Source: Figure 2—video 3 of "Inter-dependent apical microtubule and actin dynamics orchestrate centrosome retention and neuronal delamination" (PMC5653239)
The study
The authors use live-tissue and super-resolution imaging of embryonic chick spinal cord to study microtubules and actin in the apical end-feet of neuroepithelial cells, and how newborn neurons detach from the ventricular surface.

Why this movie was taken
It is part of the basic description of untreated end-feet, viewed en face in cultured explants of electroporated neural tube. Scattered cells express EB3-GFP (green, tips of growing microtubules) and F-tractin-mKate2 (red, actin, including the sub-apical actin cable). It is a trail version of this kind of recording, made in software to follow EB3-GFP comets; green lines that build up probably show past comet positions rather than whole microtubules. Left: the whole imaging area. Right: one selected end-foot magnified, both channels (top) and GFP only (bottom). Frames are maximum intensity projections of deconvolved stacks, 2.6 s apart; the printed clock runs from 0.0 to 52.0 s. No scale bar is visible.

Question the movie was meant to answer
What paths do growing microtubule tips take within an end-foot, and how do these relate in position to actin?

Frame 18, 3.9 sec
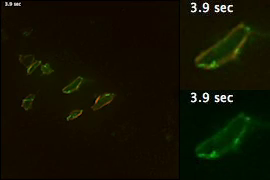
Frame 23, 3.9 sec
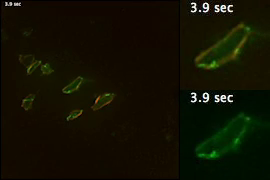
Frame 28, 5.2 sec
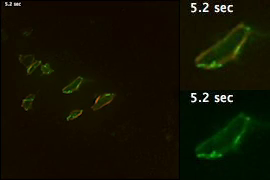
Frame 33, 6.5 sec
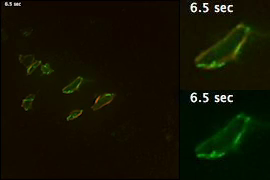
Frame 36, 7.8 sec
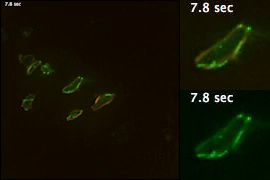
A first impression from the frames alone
The bend acts as a hub: tips leave it in opposite directions, and growth outside the rim also begins there. Seen: EB3 leaves the bend toward the far narrow end (3.9-13 s). A second strand starts on its inner side and runs the opposite way (19.5 s to about 32 s and beyond). EB3 strengthens at the bend and then appears just outside it (32.5-35 s), and a separate outer streak starts between the bend and the far corner. F-tractin already has a small spur there at 0.0 s. Inference: divergence from one site fits a non-centrosomal nucleation or anchoring site, or a place where microtubules are repeatedly rescued. The bend explains the opposed directions better than the original spot does, because the backward tip passes that spot. Alternatives: tips surface into the imaged depth at the bend, or a sharply angled margin holds more microtubules by geometry. One cell only.

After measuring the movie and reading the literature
Microtubule tips cross a bend; no proven hub
In one chick neural cell end-foot, growing microtubule tips leave a bend in the cell edge in several directions, but at least one "outside" tip had grown in from elsewhere and crossed the edge, and too few tips first appear at the bend to show that microtubules start there.

The comet paths the reader saw are real, in one cell. The hub is not established, and the tests that could settle it (births in three dimensions, with centrosome, membrane and minus-end markers) cannot be run on these movies.

The trail movie has a sister: Figure 2-video 2 shows the same end-foot without trails. One comet rests at the bend for three time points and then runs along the actin cable to the far corner; it is there in the first frame, so its origin is unseen. A second becomes clear on the inner side of the bend at time point 14 and runs the opposite way for 79 pixels, with no lead-in along the far rim. Later a comet slides from the bend outward, along a spur where F-tractin is only just above background.

The "outside" growth has another story. A comet first seen beside the original bright spot follows the lower rim, crosses the bend and is outside at time points 13-15. The outer streak starts at time point 21, about 3 pixels from where that comet was lost. Pause or rescue of the same microtubule is my inference; five time points between show no clear comet, which counts against it.

Is the bend special? Four of 15 comet starts lie near it, against about one expected: p=0.013 for a site fixed in advance, 0.29 when the site is chosen after looking, 0.83 against where comets travel. Two stricter filters give 0.042 and 0.026, which favours the reader. Without the first-frame comet these become 0.23 and 0.14, and without the likely continuation only two starts remain (p=0.31-0.72). The same method finds a true source: 19 of 34 starts sit on the marked centrosome. Neither of two other actin-EB3 movies shows a significant cluster, but these are weak tests. So a hub is unproven, not refuted.

Known anatomy may suffice. Microtubules run basal to the junctions (Fig 1) and would surface abruptly in a projection; lateral protrusions of chick end-feet carry EB3 comets base to tip (PMC8995095). Neither is demonstrated here.

The paper partly shows the event: Fig 2D's arrowhead marks the bend as a comet's starting point, and Fig 2B tracks two of these comets. The passages read do not discuss the backward or outside growth and assign rim microtubules to the centrosome. Fig 9, on centrosome inactivation, was not opened. A local anchoring or rescue site remains possible, about 12% for the novel reading.

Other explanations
(a) Non-centrosomal nucleation or minus-end anchoring site at the bend. For: #22 and #36 appear within about 12 px, #3 rests there before leaving. Against: only 2 in-movie births after removing the first-frame comet and #33, p=0.31 to 0.72; no gamma-tubulin, CAMSAP or centrosome marker. About 13%.
(b) Local pause or rescue site without nucleation. For: #33 starts where #9 was lost; #3 stationary three time points. Against: microtubule lattice not imaged; one case each. About 17%.
(c) The cell's own centrosome lies under the bend. For: centrosomal comets diverge (97% outward in the PACT control). Against: only a weak intermittent spot at the bend and a brighter early EB3 focus near (108,165). No marker, so untested. About 5%.
(d) Tracking or trail artefact. The trail movie did make outside growth look as if it began at the bend; the moving spots themselves are in the untrailed movie. About 3%.
(e) Outside comets in an overlapping labelled neighbour. No neighbour outline visible; not formally excluded. About 2%.

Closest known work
PMC5653239 (opened, source paper): same cell, marks the bend as a comet start; attributes rim microtubules to the centrosome and, in the passages read, does not discuss the opposite or outside growth.
PMC8995095 (opened, passages; nearest external paper): chick apical end-feet have sub-apical lateral protrusions with F-tractin near the tip and EB3 comets moving base to tip in most. Same: comets going beyond the end-foot outline. Left as new: only that, in one cell, a rim comet crosses at a bend and another sets off backward from there.
Abstract only: PMC6514414 (gamma-tubulin and NOCA-1 at hemidesmosomes and adherens junctions of C. elegans epidermis, nucleation suggested there); PMC4943857 (Patronin/Shot cortical foci template new growth in the Drosophila oocyte); PMC10184829 (paracingulin recruits CAMSAP3 to tight junctions); PMC3260198 (GTP-like islands promote rescue in vitro). Same idea of local sites; different cells and evidence.

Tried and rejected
Frame differencing of the trail movie, superseded by untrailed video 2 of the same cell. Drift rejected. Backward comet arriving along the far rim: no lead-in seen. Hub tested with fixed-site and scan nulls under several filters: nominal against footprint at a fixed site and under the strictest filters, lost after removing the first-frame comet or against comet traffic. Positive control finds the centrosome. Left-panel end-feet not scored (low resolution). Dark red-channel patches at comets judged display or compression effects, by eye, not measured.

